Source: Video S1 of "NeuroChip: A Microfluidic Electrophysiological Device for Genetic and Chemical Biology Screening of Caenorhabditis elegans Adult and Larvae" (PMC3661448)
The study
The authors build a transparent PDMS microfluidic chip that holds a single live C. elegans in a narrow trapping channel, so that the electrical activity of its pharynx (the feeding organ) can be recorded while drugs are washed on and off. Worms enter by a worm port; solutions enter by a separate drug port. Flow is steered by pneumatic micro-valves.

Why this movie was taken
It is a test of solution delivery in one of two chamber designs. This is the prototype, which does not have the wide perforated chamber alongside the trapping channel. A dye stands in for a drug and is added to the drug port during the movie, at a time said to be indicated in the video. Single greyscale view of the trapping region with a worm in the channel; dye darkens the fluid it enters. The paper does not give the worm's genotype for this movie (adults used elsewhere were mainly wild type, one day past L4), nor the frame interval or scale.

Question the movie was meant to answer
When dye is added to the drug port of this design, where does it go around the worm, and how long does it take?

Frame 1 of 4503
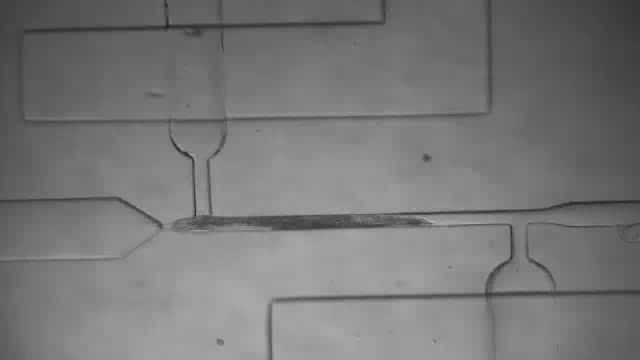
A single C. elegans lies lengthwise in the trapping channel, its body nearly filling the width. Its blunter, paler end sits at the narrow constriction, and its other end tapers to a point in open channel. The blunt end is probably the head, with the translucent pharynx in front of the darker intestine, whose gut granules and contents absorb and scatter light; the pharynx itself is not resolved here.

The pharynx is a muscular pump that draws in fluid and bacteria, and its muscle action potentials drive currents out through the mouth, which electrodes can record. A snug fit helps by limiting electrical leak around the body, but the same plug resists flow. A drug must reach the animal through the mouth or across the cuticle, a strong barrier to many compounds, so which body surface it bathes, and when, sets how any response is timed.

Two side channels, each crossed by a broad chamber that is probably a valve, join the trap: one beside the presumed head, one beyond the tail. The frame does not say which carries the drug. Fluid in both, and around the tail, is as pale as the surroundings, so no dye is detectable yet: this is the baseline. The test is whether dye passes the worm or stays on one side.

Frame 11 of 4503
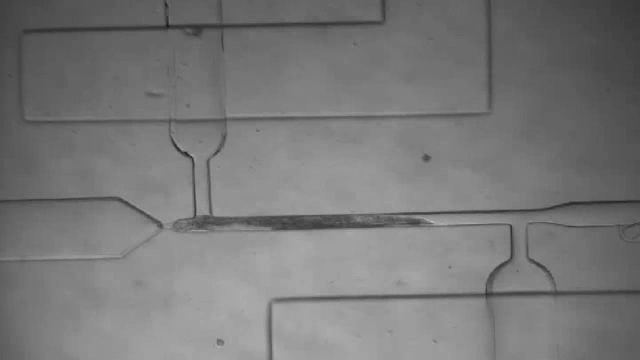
The worm holds its place and no dye has reached it, so this still extends the baseline. Its blunt end stays at the constriction and its tail tip has not shifted along the channel. Fluid behind the tail and in both side channels remains as pale as before. The slightly crisper gut texture is only sharper video compression, not a change in the intestine.

Ten frames without a body bend suggests the channel walls are restraining the animal, but the interval is too short to say whether its body-wall muscle is quiet or merely blocked. Pharyngeal pumping cannot be judged at this resolution. A thin pale strip runs along one flank of the front half of the body. It may be fluid between cuticle and wall, or just translucent tissue beside the gut; if it is fluid, the plug is incomplete there, and dye might later enter it.

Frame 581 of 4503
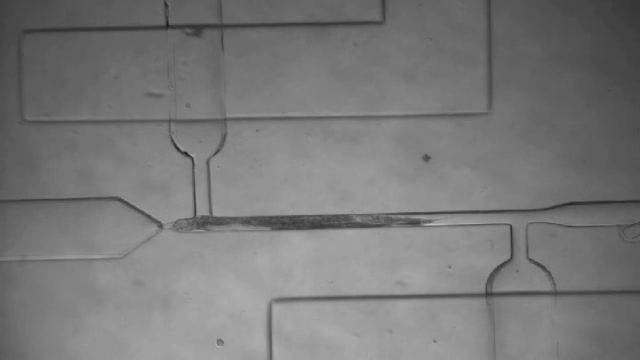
The worm stays lodged in the trap and no dye has reached it, so the baseline now spans about 580 frames. Fluid around the tail, in both side channels and ahead of the presumed head is still pale, as is the strip along the flank. That says nothing yet about whether the strip is a leak path, because no dye has arrived to test it.

The animal is alive and moving where it has room. Its tail tip first points at the wall on the inlet side, lifts away between about frames 241 and 281, and then trails toward the opposite wall. Body-wall muscle near the tail probably bends it, since the walls hold the thicker parts of the body too closely for the bends that normally show muscle activity; a small fluid movement in the trap could also push so thin a tip.

The blunt end has not backed away from the constriction, and the dark intestine keeps its place to within about half a percent of body length. Without slippage, a later darkening beside the animal can be read as dye arriving rather than the body shifting.

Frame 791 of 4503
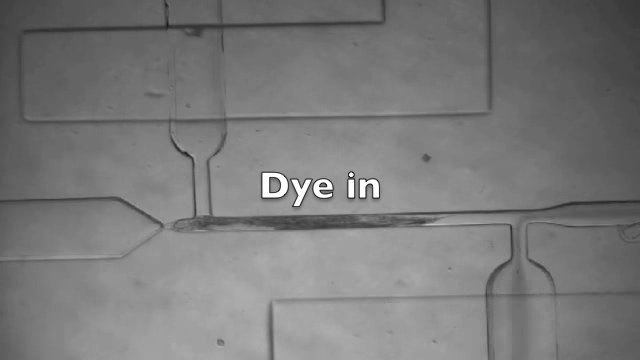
Dye now enters through the side channel beyond the tail, so that is the drug inlet, but it has not reached the worm. The caption "Dye in" marks the addition from about frame 761. By 791 the edge of the broad chamber crossing this inlet has faded and the channel beneath it has become distinct, supporting the idea that the chamber is a valve and has just opened. Dye runs as a narrow dark stream up the inlet and, at the junction, turns away from the animal into the wider channel, which probably leads to the worm port. Its sharp edges fit laminar flow, with little mixing.

The fluid between junction and tail stays pale, as does the strip along the flank. The body probably plugs the trap, leaving a nearly stagnant pocket.

The worm itself is now moving tailward, toward the inlet. The shift starts around frames 769 to 785 and reaches about 2% of body length at the rear gut but under 1% near the neck, so the body is stretching as well as slipping. Lower pressure beyond the tail, as fluid is drawn off toward the worm port, would pull it this way; the animal backing up by its own muscle would look similar.

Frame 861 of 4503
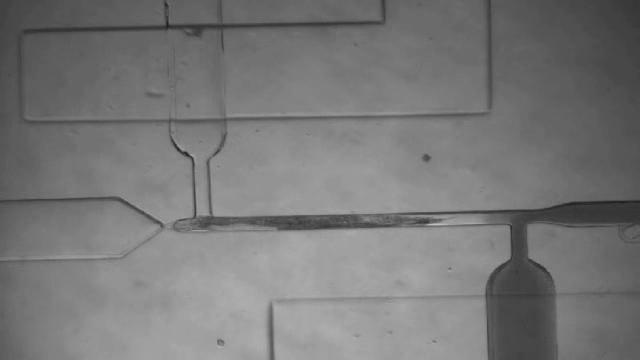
Solution in the inlet is exchanged almost at once, but delivery toward the worm is slow. By frame 803, dye fills the inlet and the wider channel leading away from the animal. A second, darker stream, probably more concentrated dye, follows the same route at frame 849 and fills both by 861. So flow is still bypassing the trap.

On the worm's side of the junction, dye has only begun to enter: its blurred edge creeps a short way toward the tail over about 60 frames, as expected for diffusion or a very weak leak into nearly still fluid. Fluid next to the tail tip stays pale, so the cuticle there is not yet visibly exposed, and neither is the head. The worm's body probably blocks through-flow, though a closed valve beyond the head would have the same effect.

The body keeps easing tailward, now by over 3% of its length at the rear gut and about 1% at the neck. It travels fastest around the valve opening and then slows while the stream continues, as a soft body would if pulled by a steady pressure difference. Any leak that difference drives past the worm would run from head to tail, against the incoming dye. Active backing is not excluded.

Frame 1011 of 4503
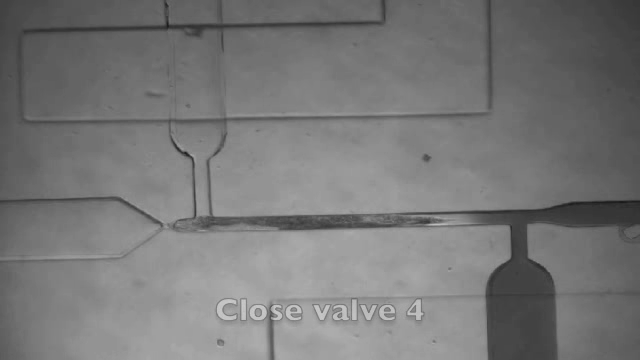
Dye is creeping steadily toward the tail, but the worm's cuticle is still not visibly exposed. The middle of the blurred front advances at a nearly constant slow pace, covering roughly a quarter of the distance from junction to tail tip over these 150 frames, while its leading haze comes closer still. The inlet and wide channel stay uniformly dark. Diffusion into nearly still fluid explains the soft edge; the even pace leaves room for a weak creep of fluid as well.

A pale pocket still separates dye from the tail. The flank strip and the fluid ahead of the presumed head are unchanged, so no bypass around the body is evident, and a drug would still be far from the mouth.

The worm's tailward displacement levels off at about 4% of body length at the rear gut and 2% at the neck by frame 960, then holds. The end of the pale flank strip moves with the gut beside it, so the strip belongs to the animal's translucent tissue, rather than being fluid fixed in the channel.

The caption "Close valve 4" now marks a deliberate change in flow routing. Which valve this is cannot be told here, and dye has not yet responded.

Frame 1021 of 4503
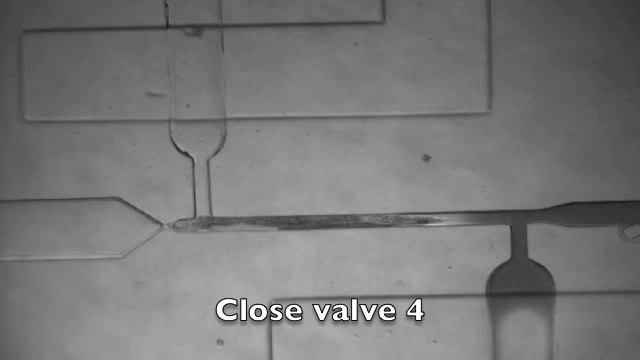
Closing valve 4 cuts off the drug supply: the valve crossing the inlet has pressed its roof down and squeezed dye out from beneath it, leaving a pale, rounded patch with a little dye along the edges by frame 1014. Dye already delivered stays in the inlet stub, junction and wide channel, so stopping supply does not wash the drug away.

The worm responds at once. Its rear gut, which had been displaced tailward while the valve was open, springs back toward the head by about half a percent of body length, while the neck hardly moves. The blurred dye front steps toward the tail in the same few frames. Fluid displaced by the closing valve, and the loss of the pull toward the worm port, would drive both. The front steps farther than the body does, so some fluid probably also slips past the animal or is taken up by give in the soft walls.

Pale fluid, now narrower, still borders the tail tip, and the flank and presumed head show no dye. The worm stays lodged, so its mouth would still be unexposed.

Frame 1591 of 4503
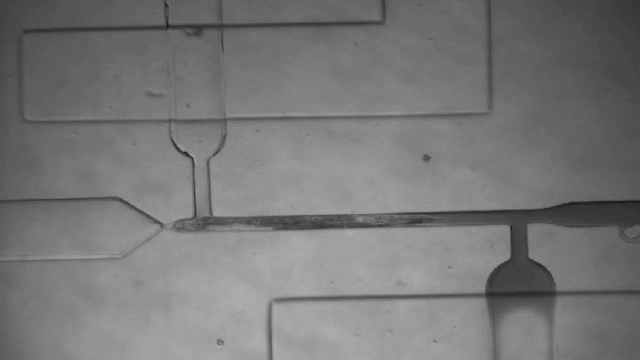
Dye reaches the worm's tail and then runs the length of its body, even though supply is shut. The tail tip is first touched at about frame 1050, roughly 260 frames after dye entered the inlet; fluid there is about half dyed by 1120 to 1160 and nearly uniform by 1300 to 1400. The animal helps: its rear gut slides headward by some 2% of body length, mostly before frame 1121, undoing most of the displacement that began when the valve opened. This piston-like recoil would draw dye in behind it. It looks passive and elastic, though shortening by muscle is possible.

The rounded pocket holding the presumed head darkens slightly from about 1270 to 1300, and dye appears at the base of the head-side channel by about 1360, reaching a quarter of the inlet level there at 1591. So dye has passed the body about 500 to 600 frames after it entered. Diffusion took some 250 frames to cross the short pocket behind the tail; a path about four times longer would take many times that, not another 250 to 300. A slow leak through thin gaps along the cuticle must therefore carry it.

The flank strip stays pale while dye passes, as expected for tissue. Exposure of the mouth remains unproven.

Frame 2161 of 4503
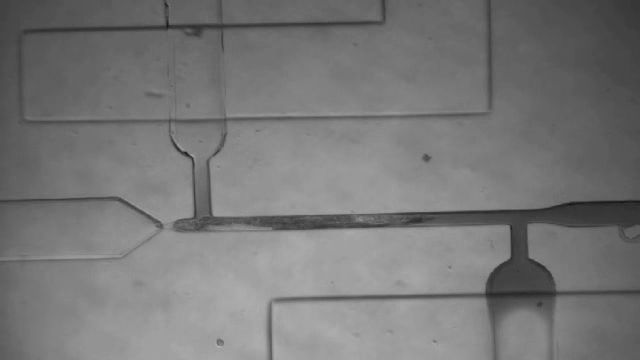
Dye keeps arriving beside the presumed head after leaking along the worm's body, so the animal is a leaky plug rather than a seal. The base of the side channel there, already tinted at the start of this interval, climbs from about a quarter to more than 60% of the inlet level by 2161, roughly 1,400 frames after dye entered. It stays darker near the trap than toward its broad chamber, as expected if dye enters from the worm's side and spreads on mainly by diffusion.

The route is probably thin gaps between the cuticle and channel walls, such as corners that a round body cannot fill. The flank strip stays pale, in keeping with translucent tissue.

The worm remains lodged, with only a slight further settling toward the head. Its cuticle is now exposed from tail to neck, and the rounded pocket around its front tip also darkens gradually, so dye probably bathes the tip. The constriction just ahead shows no darkening, so dye at the mouth, or swallowed into the pharynx, is unproven.

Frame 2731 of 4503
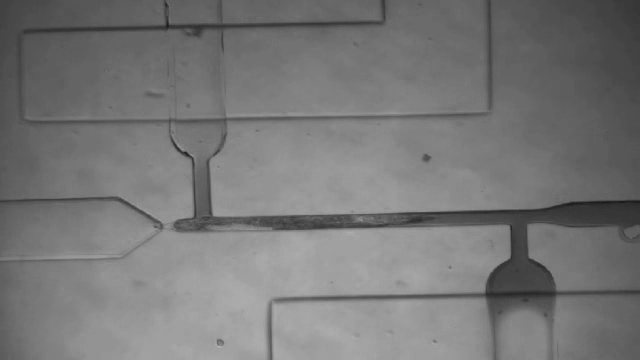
Dye keeps leaking past the worm, so exposure around the front of its body is still rising about 1,900 frames after it entered the inlet. The narrow side channel beside the presumed head darkens gradually and becomes more even along its length; next to the worm it reaches about three quarters of the inlet level. The animal therefore still sits in a gradient, with less dye at the front than the tail, and a drug would act on it as a slow ramp, not a step.

A continued weak leak through thin gaps around the cuticle, with diffusion spreading dye up the side channel, fits this smooth rise. Dye has begun to tint the rounded widening of this channel, where it is diluted into a larger volume with little outflow.

The worm is alive but still lodged. Its tail bends toward the wall opposite the inlet at about frames 2569 to 2577, holds there, and starts to relax around 2713. The rise beside the head shows no jump with this bend, so tail movement is not obviously pumping dye forward. The pocket around the front tip darkens further, but the constriction and the channel beyond it do not, so dye at the mouth or swallowing remains unproven.

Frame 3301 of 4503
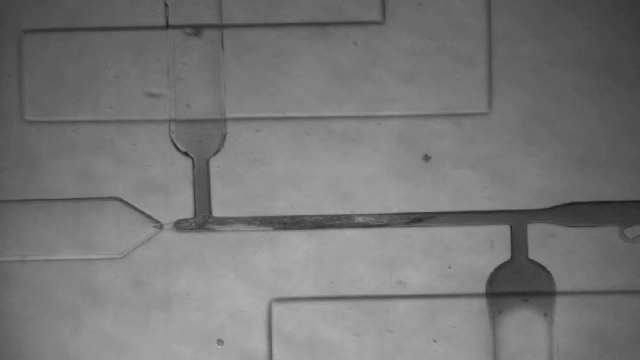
Dye exposure beside the front of the worm rises to a near-plateau, and the front of the body then begins to bend. The narrow head-side channel climbs to about 90% of the inlet level next to the worm and stops rising at about frame 3200; its rounded widening fills to a little over a third, then slows. A diffusive rise should ease off gradually, so this rather sudden stop suggests that the leak along the body weakened.

From about frame 3235 the worm's neck draws away from the wall opposite the side channel and bulges toward that channel's mouth, opening a thin gap that fills with dye. Body-wall muscle contracting on one side would do this. The plateau comes slightly first, so the bend is not clearly its cause, although a neck pressed to the mouth could help keep dye out; a pressure change could underlie both.

Dye fades just under the near edge of the broad chamber, and the channel beyond stays pale. That chamber is therefore probably a closed valve, making this side channel nearly a dead end, so slow delivery cannot be blamed on the body's fit alone. The flank strip is unchanged, and the channel beyond the constriction shows no dye; swallowing is still unproven.

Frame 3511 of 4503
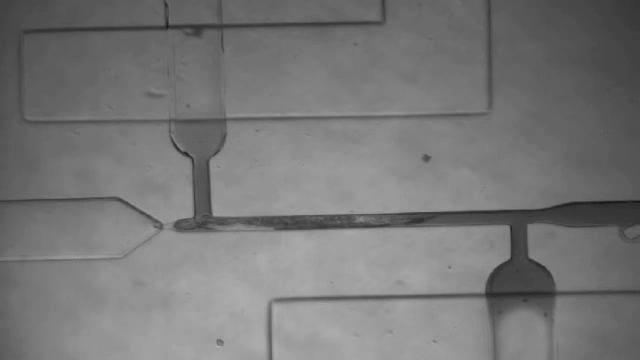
The worm's dye exposure has nearly levelled off while it holds and deepens a bend in its neck. The neck arches further toward the mouth of the head-side channel, and the gap it leaves against the opposite wall widens and is as dark as the surrounding dyed fluid. Because the displacement is local, leaving the front tip in place and growing smoothly over these 210 frames, sustained contraction of body-wall muscle on one side is the likeliest cause. It shows that the animal is alive after long exposure to the dye, though pumping remains unresolved.

The narrow side channel stays constant at close to 90% of the inlet level beside the worm, so little tail-to-head difference is left along the body itself. What remains lies farther along the dead-end channel: its rounded widening, at under half the inlet level, darkens only slightly, and dye still stops near the edge of the closed chamber.

The blunt front now lies in a rounded end of the trap about as dark as the adjoining side channel. The mouth may therefore be exposed, but the constriction and channel beyond stay pale and swallowing cannot be shown.

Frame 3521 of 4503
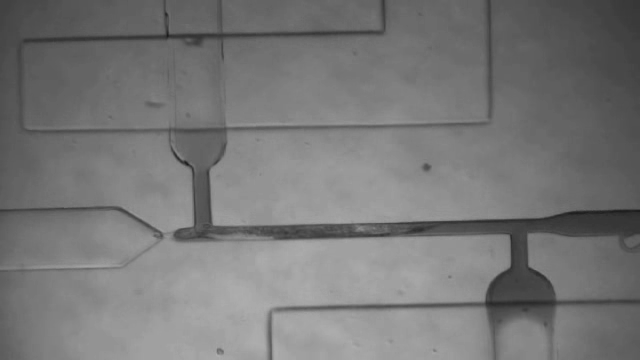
The worm and the dye around it did not visibly change over these ten frames. The animal, the channel walls, both chambers and specks in the chip all begin to shift together by the same amount, so the whole device is moving under the camera. The gut texture, the bent neck and the tapered tail keep their positions relative to the trap, which rules out any visible slide or new body bend as the cause.

The movement has not pumped fluid past the body. Dye is still about as dark beside the front of the worm as before, still stops near the edge of the closed chamber there, and still fills the inlet stub and junction beyond the tail, while the channel beyond the constriction stays pale. The cuticle's exposure therefore remains near its plateau, and no valve change is visible. Whether the pharynx swallows dye still cannot be judged.

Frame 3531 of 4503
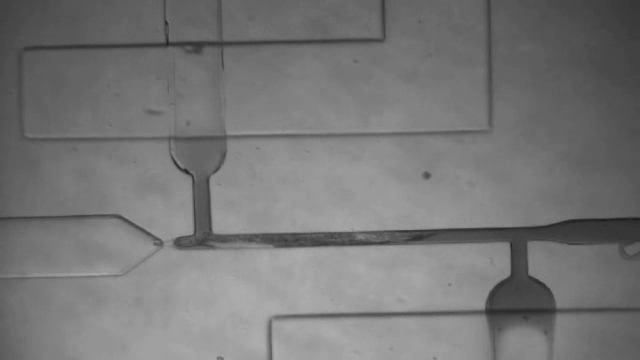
The worm and its dye exposure stay the same over these ten frames. The animal, channel walls, valve chambers and fixed specks all keep shifting together in the same direction, so the chip is still being moved under the camera. Relative to the trap, the gut's pale patch, the dark tapering tail and the end of the pale flank strip keep their places, so the body has neither slid nor visibly changed its bend.

Dye beside the front of the worm is no darker, still fades at the edge of the closed chamber, and remains paler in the widening there than in the inlet stub beyond the tail. Moving the chip has therefore not visibly driven fluid past the body, consistent with a snug fit and closed outlets. The fluid beyond the constriction stays pale. The cuticle remains near its exposure plateau, but ten frames are too few to detect slow diffusion, and swallowing by the pharynx is still unresolved.

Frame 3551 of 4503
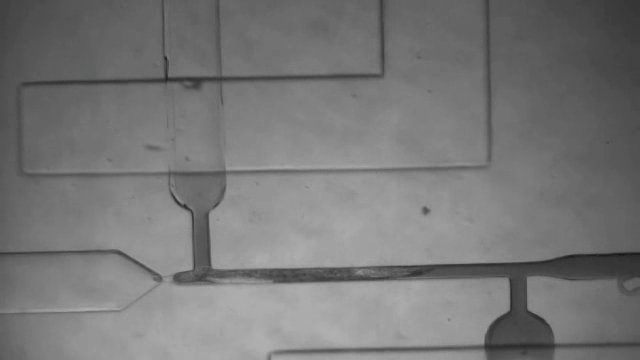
The worm and its dye exposure remain unchanged over these twenty frames. The animal keeps its place in the trap while the whole chip slides steadily in one direction under the camera. The gut's pale patch, the dark tapering tail and the flank strip all keep their positions relative to the walls, so no new body bend or slippage is visible. This continuous travel looks like someone moving the stage to inspect the side channel beside the presumed head.

The move brings more of that side channel into view. Dye still stops near the edge of the closed chamber, and the newly visible stretch beyond it is pale, strengthening the case for a dead end there. With no visible outflow past the head, the drug stand-in probably stays around the animal at its slowly reached plateau. The fluid beyond the constriction is still pale, and pharyngeal uptake cannot be judged.

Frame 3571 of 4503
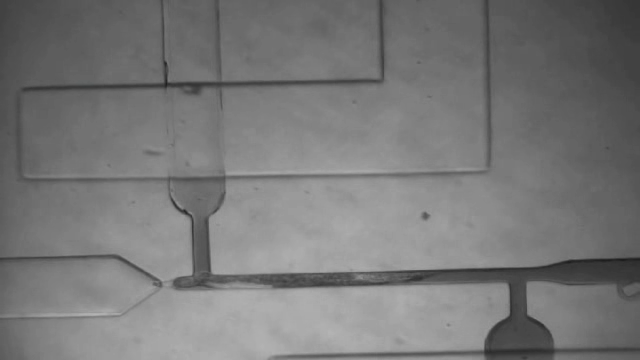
The worm and its dye exposure did not visibly change over these twenty frames. The chip finishes its travel by about frame 3558 and then holds nearly still, which fits a deliberate repositioning of the view. The intestine's pale patch, the tapering tail and the end of the flank strip keep their places in the trap, so the animal has neither slid nor visibly bent.

Dye beside the front of the worm is no darker and still stops at the edge of the closed chamber. With no outflow there and the drug inlet still shut, nothing is visibly refreshing or washing away the fluid around the cuticle; a drug held this way would probably linger, with only slow diffusion evening out the remaining tail-to-head difference. The channel beyond the constriction stays pale, and pumping or swallowing by the pharynx remains unresolved.

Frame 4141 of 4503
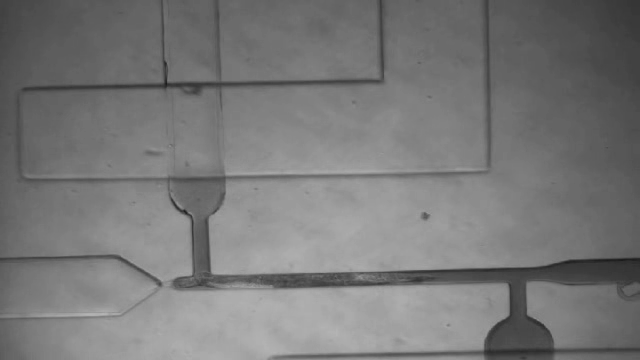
The worm keeps its neck bent, and its bend slowly deepens while dye edges farther up the dead-end side channel. The neck stays arched toward that channel's mouth, and the dyed gap between it and the opposite wall becomes longer and clearer. The tail also moves: lying toward the wall opposite the inlet at first, it swings back to mid-channel between about frames 3881 and 4001. These separate, slow changes at the two ends fit body-wall muscle activity in an animal that the walls will not let swim.

Next to the worm the narrow side channel no longer darkens, so exposure of the cuticle is at its plateau. Only the rounded widening beyond it darkens, slowly and smoothly, from about a third to 40% of the inlet level. With supply shut and this channel apparently closed off, dye already beside the neck is probably just diffusing onward, with a little still passing the body. No step in dye accompanies either movement, so body bends are not visibly driving the transfer.

Dye reaches only slightly under the edge of the closed chamber. The flank strip and the channel beyond the constriction stay pale. The front tip is probably bathed in dye, but swallowing by the pharynx cannot be judged.

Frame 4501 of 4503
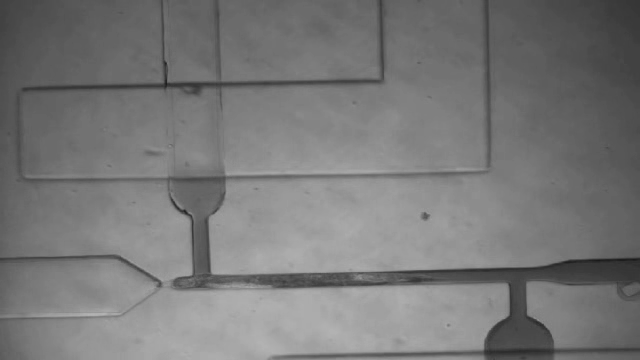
The worm abruptly releases its neck bend. At about frames 4345 to 4377 the neck drops back against the wall it had left, the dyed gap there closes, and the front of the body shifts headward by roughly 1% of body length. So quick an end to a posture held for some 1,100 frames fits muscle relaxing or switching sides; a pressure change is not excluded, but dye shows no matching step. The front then looks paler and more granular because tissue has replaced the dyed gap, which is not evidence of uptake.

Exposure along the body is close to even: fluid beside the neck is at nearly 90% of the inlet level and steady. The rounded widening farther up the head-side channel is still filling, at only about 43%. Dye hardly passes the closed chamber's edge, and the channel beyond the constriction stays pale.

Overall, dye exchanged the inlet within about 70 frames, first touched the tail after about 260, passed the body after 500 to 600, and took about 2,400 to level off beside the neck. A drug's onset here would therefore partly reflect slow delivery rather than the pharynx's own response time. Because supply was shut early, continuous flow might be faster; swallowing remains unproven.

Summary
A single worm nearly fills the trapping channel, its tapered tail toward the drug inlet and its blunt, presumed head at the constriction. "Dye in" appears at about frame 761. As the inlet valve opens, the body is displaced tailward, by about 4% of its length at the rear and 2% at the neck by 960. Dye enters by 791 and fills the inlet and the wide channel leading away from the worm by 803, with a darker stream by 861. Only a blurred front creeps toward the tail. Closing valve 4 (1011–1014) shuts the supply; the body recoils headward, mostly by 1121, and dye follows. It touches the tail from about 1050, tints the pocket around the presumed head by 1270–1300 and enters the side channel there by 1360. That passage is too fast for diffusion alone, so the body is a leaky plug. Beside the neck, dye levels off at about 90% of the inlet level near 3200. The neck then bends from about 3235 and releases at 4345–4377; the tail bends too. The worm stays trapped throughout, and pumping is never resolved.

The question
The movie answers this partly. Dye first bypasses the worm toward what is probably the worm port (791–861). It touches the tail about 260 frames after entry, with half the final level there by 1120–1160. It has passed the body after roughly 500–600 frames, reaches over 60% of the inlet level beside the neck by 2161, and levels off about 2,400 frames after entry. The widening of the dead-end side channel is still filling at 4501, at about 43%. The route is probably thin gaps around the cuticle, by weak leak flow. The head-side outlet appears closed, so slow delivery cannot be blamed on the body alone; but in the paper's companion movie of the perforated design, with a similarly slow-filling head-side channel, tail and head begin to darken within about 10 frames of each other. Real time is unknown without a frame interval, and the two movies' intervals may differ. Dye at the mouth is likely but not proven, and swallowing is unseen. Early valve closure means delivery under continuous flow was barely tested.

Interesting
First, the tail is exposed some 250–300 frames before the presumed head. In C. elegans, both tail (phasmid) and head (amphid) neurons detect repellents and trigger avoidance [PMC5584987], so a drug could act on tail sensation before feeding. The delay is clear; head orientation is probable and any sensory effect is a guess. Test by imaging calcium in both neuron groups, with worms loaded in each orientation.

Second, the body moves tailward around valve opening (769–960) and back after closure (1017–1400), more at the rear than the neck. This looks like passive stretch and recoil under pressure, and while it lasts it would oppose dye entry. The movement starts slightly before the valve visibly lifts, so active backing is possible. Test with dye-free valve cycles and paralysed worms.

Third, the neck holds a bend for about 1,100 frames (3235–4345) and then drops it within about 30. It begins just after dye stops rising beside it. It is probably muscle activity; whether it responds to the dye, to confinement or to pressure is unknown. Test with dye-free controls and paralysed worms, recording pressure at the ports.

